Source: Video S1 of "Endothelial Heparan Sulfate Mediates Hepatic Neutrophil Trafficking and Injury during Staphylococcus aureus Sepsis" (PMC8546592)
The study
The authors infect mice with Staphylococcus aureus through the bloodstream as a model of sepsis, and study the surface layer of liver blood vessels, in particular the sugar chain heparan sulfate, and how neutrophils behave in the liver.

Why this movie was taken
It is a representative view of the liver of a living, anaesthetised mouse at the start of infection. The left liver lobe was imaged by time-lapse intravital confocal microscopy (z-stacks, 25x water objective). 5 × 10^7 CFU of S. aureus expressing GFP (green) were injected into the circulation immediately after imaging began. Magenta is a fluorescent Ly6G antibody: strong magenta marks neutrophils, weak magenta is nonspecific tissue labelling that shows the sinusoids (small liver vessels). Kupffer cells are not labelled. The mouse genotype is not stated for this movie. A title card comes first, then a single image panel. The card says 23 min; the caption says the first 20 min after infection, one image every 90 s. No clock is mentioned. Scale bar 100 µm.

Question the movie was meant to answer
What happens to the injected bacteria in the liver over this period, where are they relative to the neutrophils, and does their number in view change with time?

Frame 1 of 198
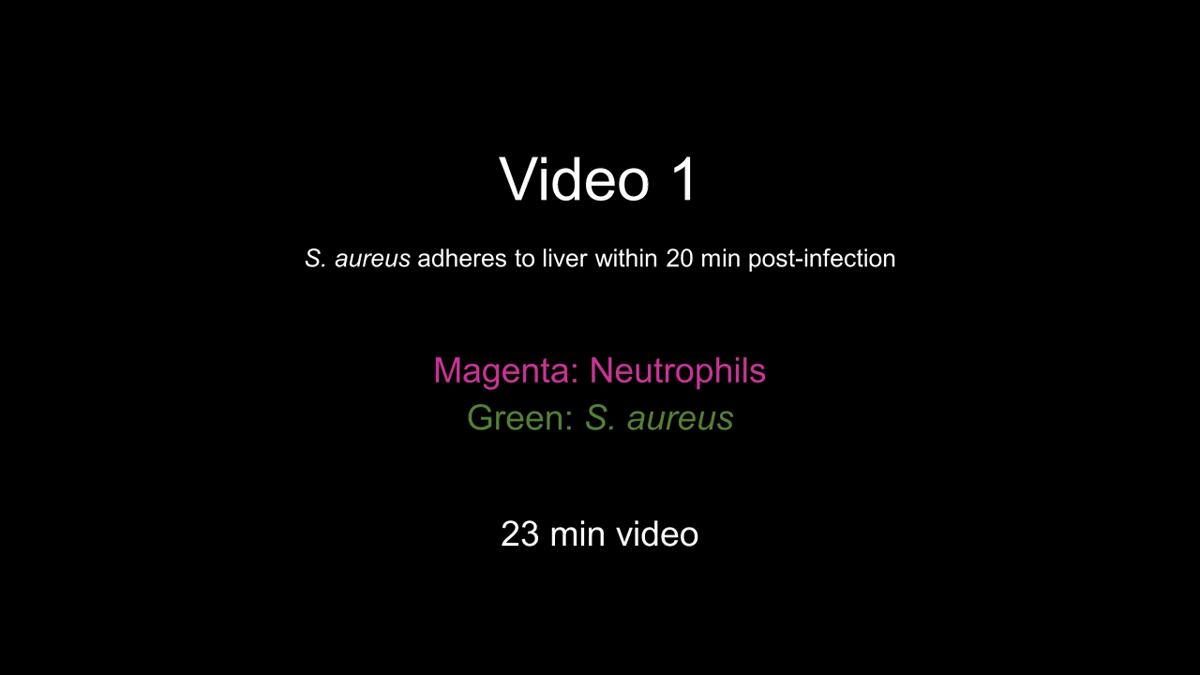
The liver works as a filter for blood-borne bacteria. Portal and arterial blood slows as it passes through the sinusoids, narrow vessels lined by fenestrated endothelium whose surface carries a glycocalyx rich in heparan sulfate. Kupffer cells, the resident macrophages, sit within these vessels, and work in other mouse models shows that they capture most circulating *S. aureus* within minutes. Neutrophils patrol the same channels and can be recruited in greater numbers, crawling along or adhering to the endothelium through adhesion molecules and glycocalyx components such as hyaluronan.

The experiment puts a large dose of GFP-expressing *S. aureus* into this circulation and asks where the bacteria stop, whether they lie on or apart from Ly6G-bright neutrophils, and whether they accumulate. A stationary bacterium could be held by a Kupffer cell, by endothelium or by a neutrophil; because Kupffer cells are unlabelled, position alone will not separate the first two. With an image only every 90 s, freely flowing bacteria will mostly be missed, so persistent GFP spots would point to arrest.

The liver is not yet visible: this frame is a title card, whose statement that the bacteria adhere within 20 min is the authors' conclusion, still to be tested against the images.

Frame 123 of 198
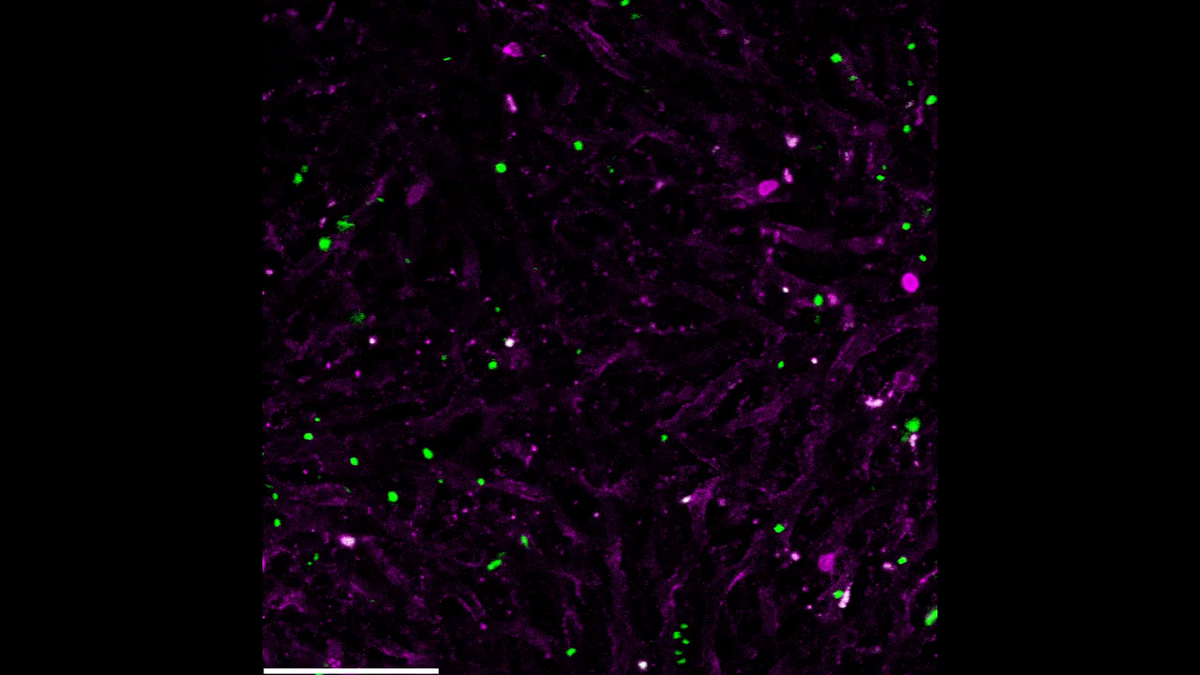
Injected *S. aureus* have already reached the liver microcirculation in the first image of the tissue: about 50 GFP spots are scattered among the faintly labelled sinusoids, which fits the rapid delivery expected from intravenous injection. One image cannot show arrest, however. Compact spots may be held bacteria, while the thin slivers may be bacteria moving during the scan.

Many spots are several micrometres across, much larger than a single coccus of about 1 µm. They are probably clumps or several bacteria gathered on one cell, plausibly a Kupffer cell, although blur also enlarges bright objects.

Only a few rounded, strongly Ly6G-positive neutrophils are present, and most GFP spots lie away from them, so neutrophils do not appear to be the main site of bacterial localisation here. Some smaller bodies give signal in both channels; these could be neutrophil-associated bacteria or autofluorescent tissue.

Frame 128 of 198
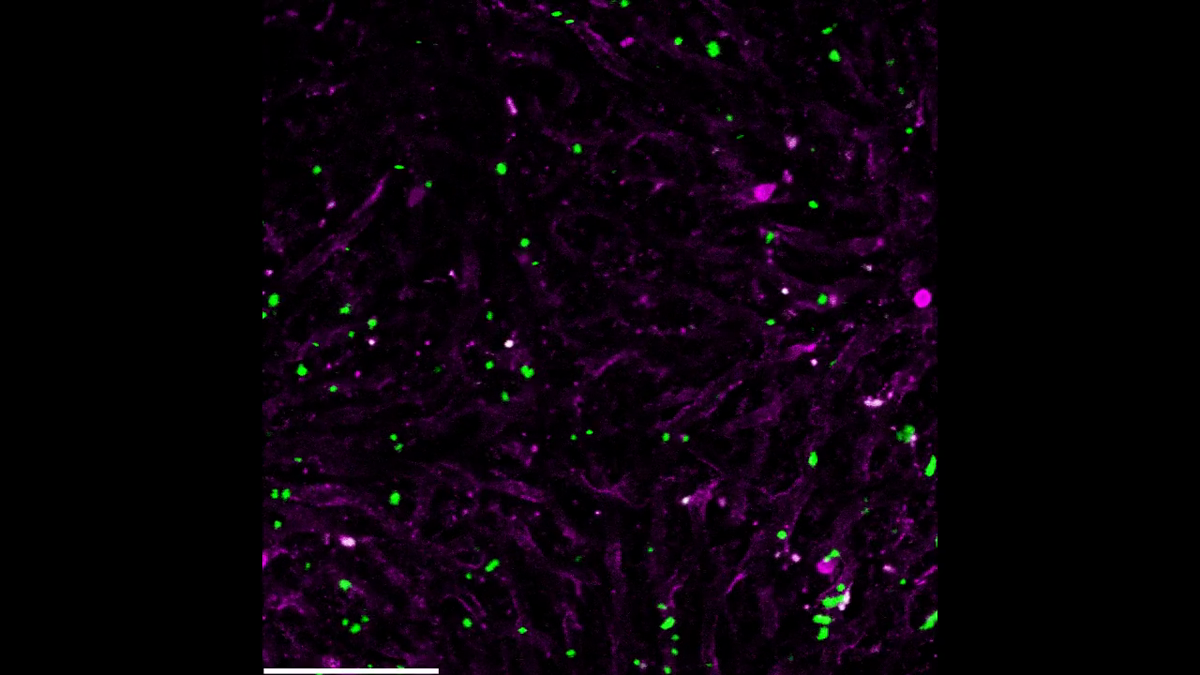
The liver microcirculation is now retaining some bacteria while others still pass through or let go. Across three successive acquisitions, so roughly 3 min at the stated rate, a subset of GFP spots holds position, which is the first direct evidence of arrest. Other spots appear in one image and are gone in the next, including some large ones, so size alone does not mean firm capture.

GFP spots become more numerous overall. This is too fast for growth, since *S. aureus* needs about 20 to 30 min to divide, so delivery from blood is the likely source. Several bodies gather beside one neutrophil in the lower right. They mostly border it, so a neighbouring Kupffer cell could equally be holding them.

Neutrophils remain few. One changes shape in place, and an elongated one probably crawled tens of micrometres. Many dual-channel bodies stay fixed, which favours autofluorescent tissue over the bacteria-carrying neutrophils I considered earlier.

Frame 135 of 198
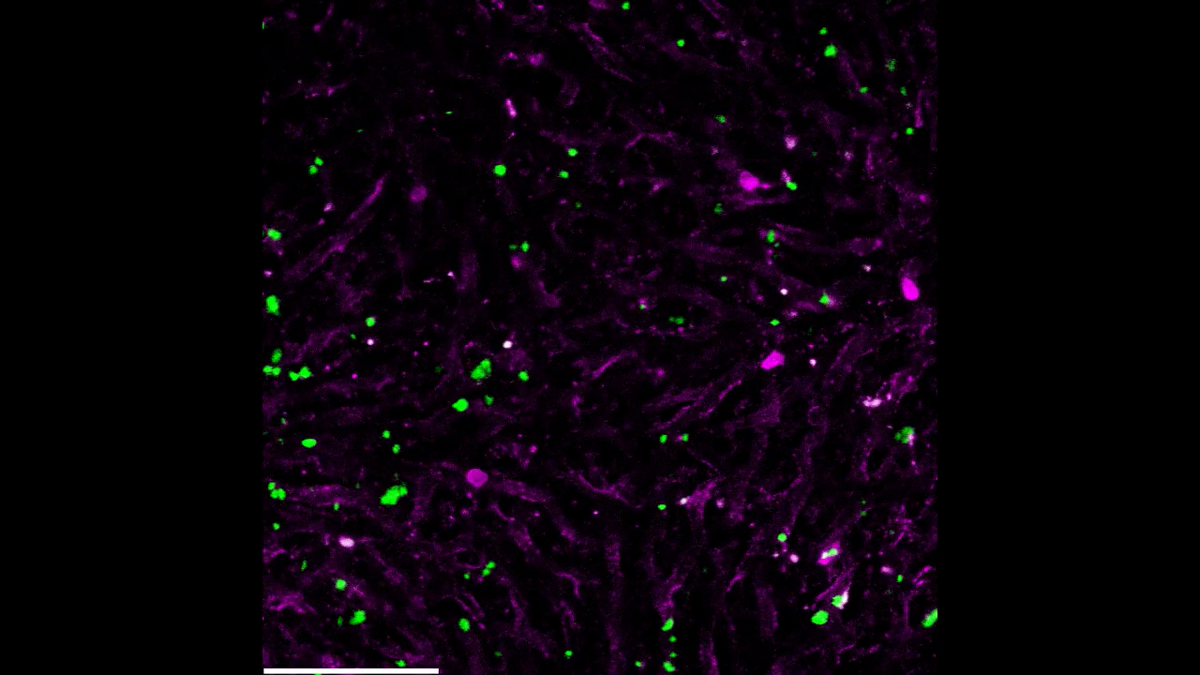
Bacterial retention is becoming concentrated at particular sites while other *S. aureus* still move through. Over about three further acquisitions, roughly 4.5 min, many GFP spots hold position, and one in the lower left enlarges stepwise from a compact spot to a lobed clump. Growth this fast points to repeated capture or aggregation at one site, probably a Kupffer cell, though clump-laden endothelium cannot be excluded. Turnover continues: several large bodies vanish, the cluster in the lower right partly thins, and some new large clumps are too recent to call arrested. The total number of spots does not clearly keep rising.

Neutrophils remain a minority site. The one I suspected was crawling has stopped and now changes shape in place, while two others shift only slightly. A rounded one is newly in view, probably brought by flow. Beside the lower-right cluster, GFP now overlaps a Ly6G-positive body rather than bordering it, so binding or uptake there is possible, but overlap in depth would look the same.

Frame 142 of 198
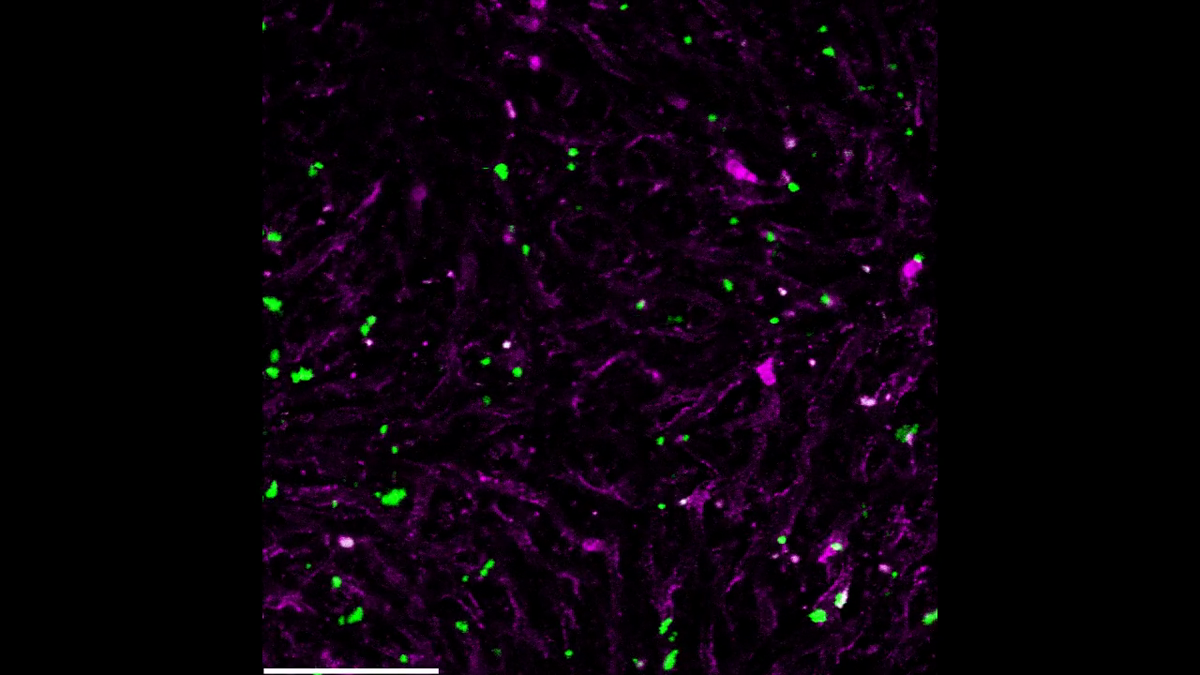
Bacterial retention has settled into a balance. Most *S. aureus* spots keep their places over about three more acquisitions (roughly 4.5 min), and the lobed clump in the lower left persists without clear further growth, as expected if bacteria are firmly held there. A few sites gain GFP, probably by new capture. The large clumps near mid-left that I called too recent to judge are gone by the next image, and two others appear and vanish below the centre, so flow, detachment or movement out of the imaged depth still removes bacteria. The number in view shows no obvious net rise.

Neutrophils are more active but still sparse. The rounded one that had just arrived has gone, while a fainter Ly6G-positive cell stays in the lower centre, probably newly adhered. The upper neutrophil elongates and crawls roughly 10 µm away from a nearby GFP spot. The one at the right edge creeps upward and ends with a new GFP spot at its border: possible contact, but not proof of uptake.

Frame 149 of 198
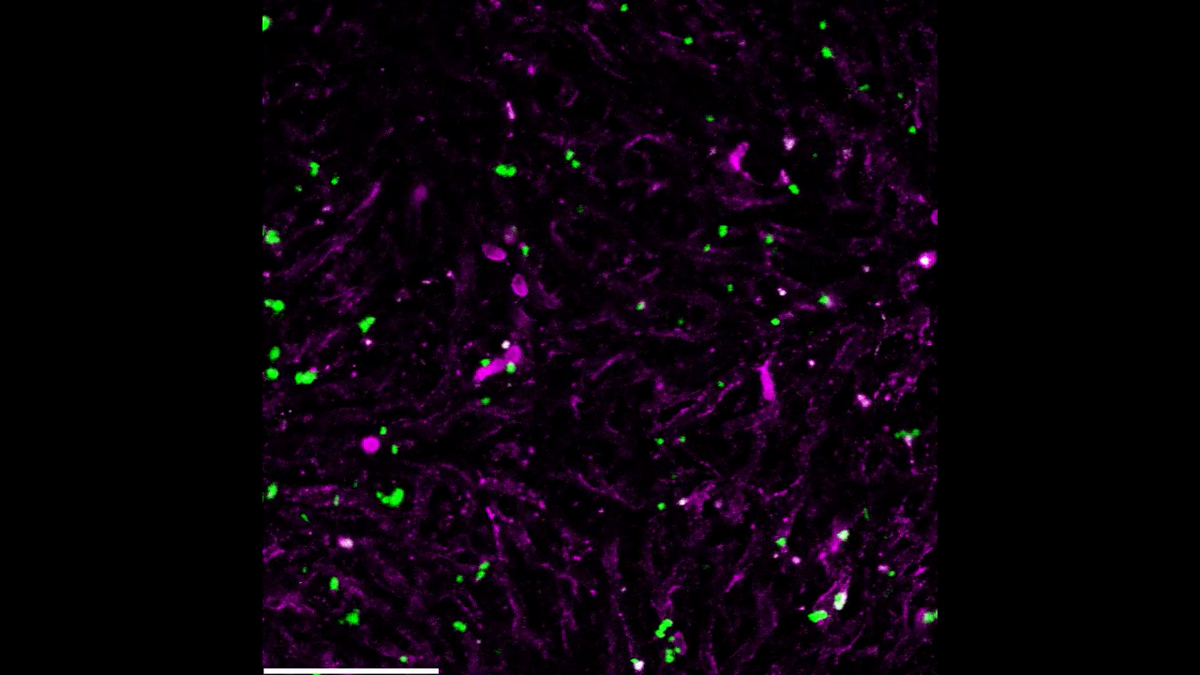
Neutrophil traffic through the sinusoids is rising while the bacteria stay largely where they were caught. Over three acquisitions (about 4.5 min), a pair of Ly6G-bright cells appears in the lower left and is gone in the next image, as is a single cell near the top. Several more then appear at once, some lined up as if in one sinusoid. An elongated group overlaps GFP spots already held there, so neutrophils can come to arrested bacteria. One image cannot tell whether these cells are adhering or passing.

The right-edge neutrophil gives better evidence of bacterial association: the GFP once at its border now overlaps its body and moves with it over several micrometres, which favours attachment or uptake. The faint lower-centre cell I called newly adhered shifted and is now gone, so any hold was temporary.

Most bacterial sites persist, still mostly away from neutrophils, with no clear net rise. The lower-left clump only changes shape, while one near the bottom becomes smaller spots, perhaps by partial detachment.

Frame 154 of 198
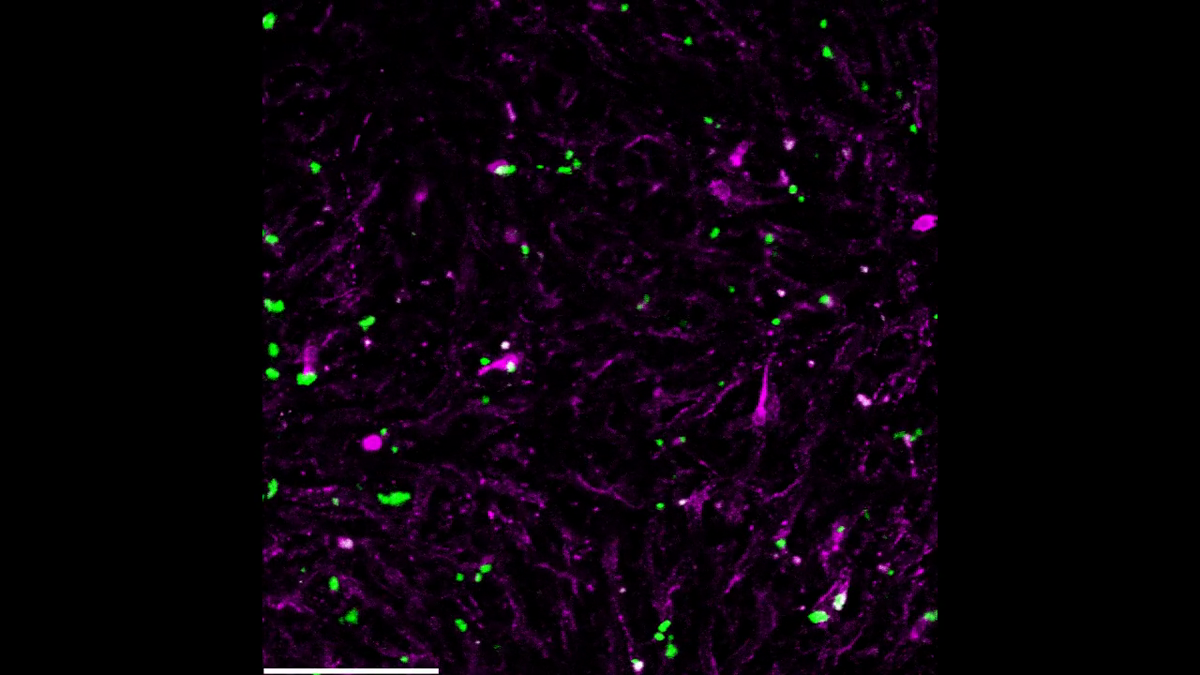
Neutrophils are now engaging bacteria that were already caught. Over two new acquisitions, about 3 min, a Ly6G-bright cell appears beside the long-held clump near the upper centre-left, then shifts and partly overlaps it. Another comes to the clump near the left edge and stays against it as it stretches out. Since the bacteria barely move and the cells come to them, recruitment to trapped *S. aureus* is likely, perhaps guided by complement fragments or bacterial formyl peptides. Chance lodging in a partly blocked sinusoid remains possible, and overlap does not prove uptake.

The row of neutrophils seen earlier was mostly passing: its two oval cells are gone, while one elongated cell remains with GFP sites at its border and over its body. Right of centre, a neutrophil's body advances roughly 15 µm while a thin tail trails behind, as in adherent crawling. The GFP-carrying right-edge cell has left the view.

Most bacterial sites persist, with small gains and losses but no clear net rise, and many still lack a neutrophil.

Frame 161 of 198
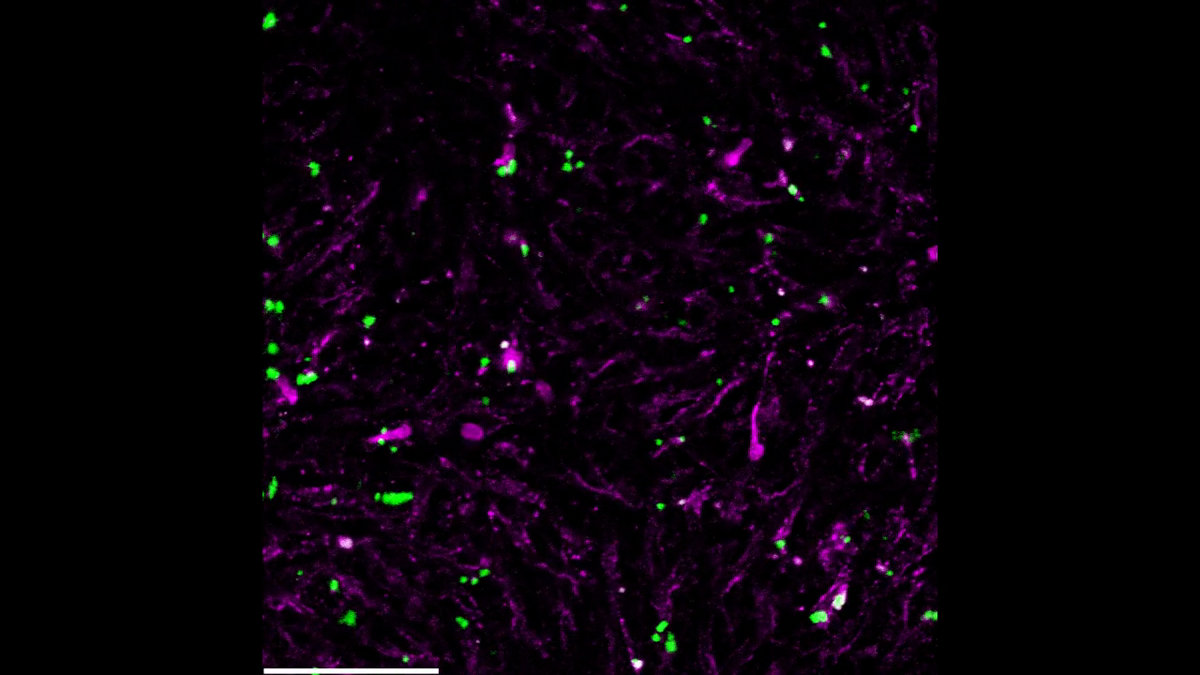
Neutrophils are now sampling trapped bacteria, some settling on them and others leaving, while the bacteria mostly stay put. Over about three acquisitions (4.5 min), the rounded neutrophil in the lower left flattens into an elongated shape among GFP spots, suggesting a change from arrest to adhesion and spreading. Two of those spots were already held there; a third appears at the cell's border as it spreads, so it was either just captured or brought by the cell. Another neutrophil, left of centre, draws in its tail and rounds up around a GFP spot, as expected of attempted engulfment, though uptake is not shown. At the upper clump, a neutrophil shifts around bacteria that become more lobed, so it may be pulling on them.

Contact can also fail: the neutrophil at the left-edge clump is gone by the second new image with the clump still there, and another Ly6G-bright cell then comes in from the edge beside it. The tailed neutrophil advances about 20 µm, continuing its crawl.

One GFP spot right of centre, in view since the early images and until now shifting only slowly, creeps roughly 10 µm with no Ly6G-bright cell on it, so an unlabelled mobile cell or slow sliding is possible. Bacterial numbers show no clear net change.

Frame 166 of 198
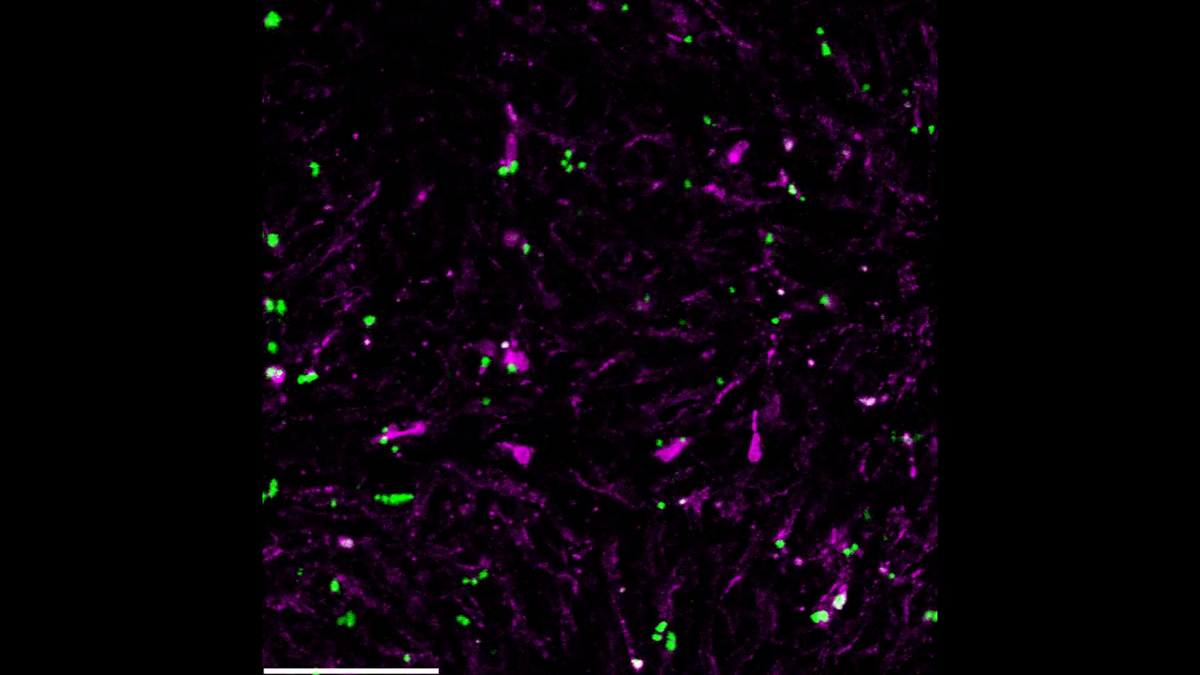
Neutrophil contact with trapped *S. aureus* is dynamic, with cells gathering at fixed sites and partly withdrawing over two new acquisitions, about 3 min. The left-edge neutrophil moves off one clump and rounds up over a neighbouring GFP spot, staying through both images. Another appears against a pair of fixed spots near the centre and remains, suggesting adhesion. An oval cell gives way to a polarised one about 25 µm away, probably the same cell crawling.

The possible engulfment left of centre now looks weaker: the neutrophil's body shifts while the GFP stays put at its border. The lower-left neutrophil likewise stretches about 10 µm away, leaving bacteria at its rear, so something else, perhaps a Kupffer cell or endothelium, may anchor them. The tailed neutrophil stalls and its thin trail fades.

The creeping GFP spot travels another 20 µm or so in a steady direction without a Ly6G-bright cell, favouring transport by an unlabelled leukocyte, perhaps a monocyte, although sliding remains possible. Most bacterial sites persist, with no clear net change.

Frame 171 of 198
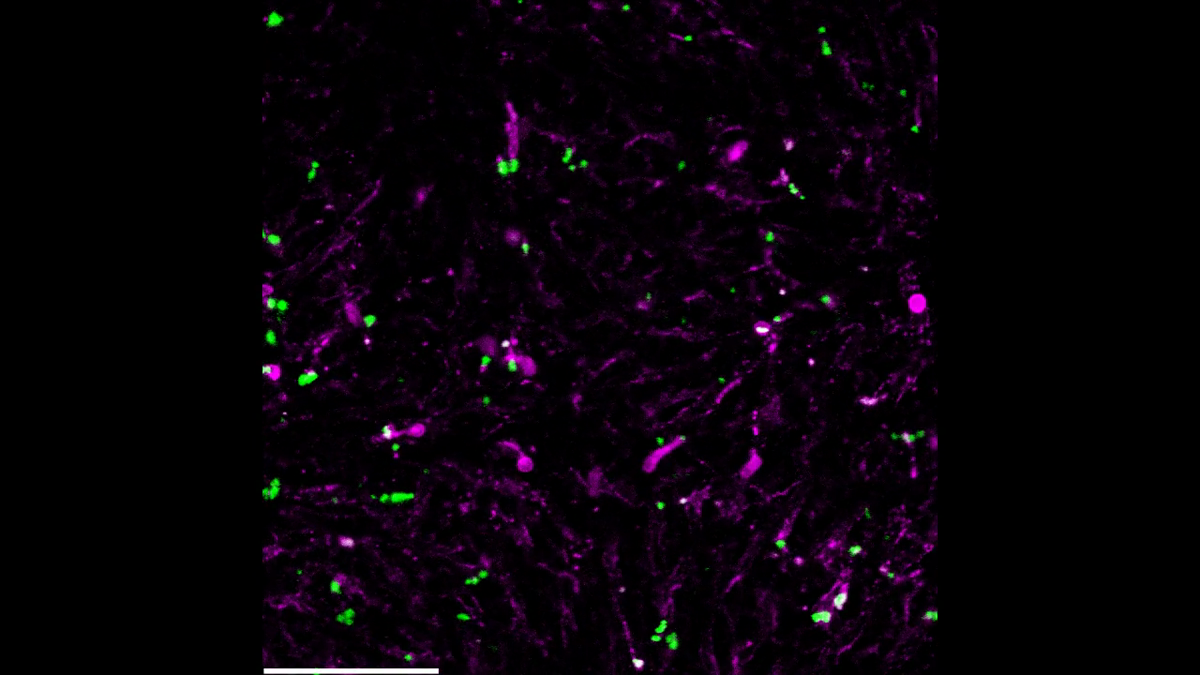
Neutrophils continue to arrive, and one probably brings bacteria with it. Over two new acquisitions (about 3 min), a rounded Ly6G-positive cell appears right of centre with a compact body inside its outline that also gives GFP-channel signal. Nothing comparable was there one image earlier, so the cell probably carried it in, perhaps as ingested *S. aureus* like that of the earlier right-edge cell, although autofluorescent cargo is possible. A very bright round neutrophil appears near the right edge, while another near the bottom lasts one image, so recruitment mixes with passing traffic.

Adherent neutrophils also begin to shift bacteria. In the lower left, two GFP spots about 6 µm apart come together under the cell's rear as its body rounds up ahead, as if drawn together. At the left edge, GFP under a settled neutrophil leaves the position it had held since early on, by only a few micrometres. The central cell instead stretches its body away while its rear stays at a fixed GFP spot. The tailed neutrophil advances about 10 µm while its trail breaks into pieces, possibly shed membrane.

The creeping GFP spot moves on another 10 µm or so without a Ly6G-bright cell. Most other bacterial sites persist, with no clear net change.

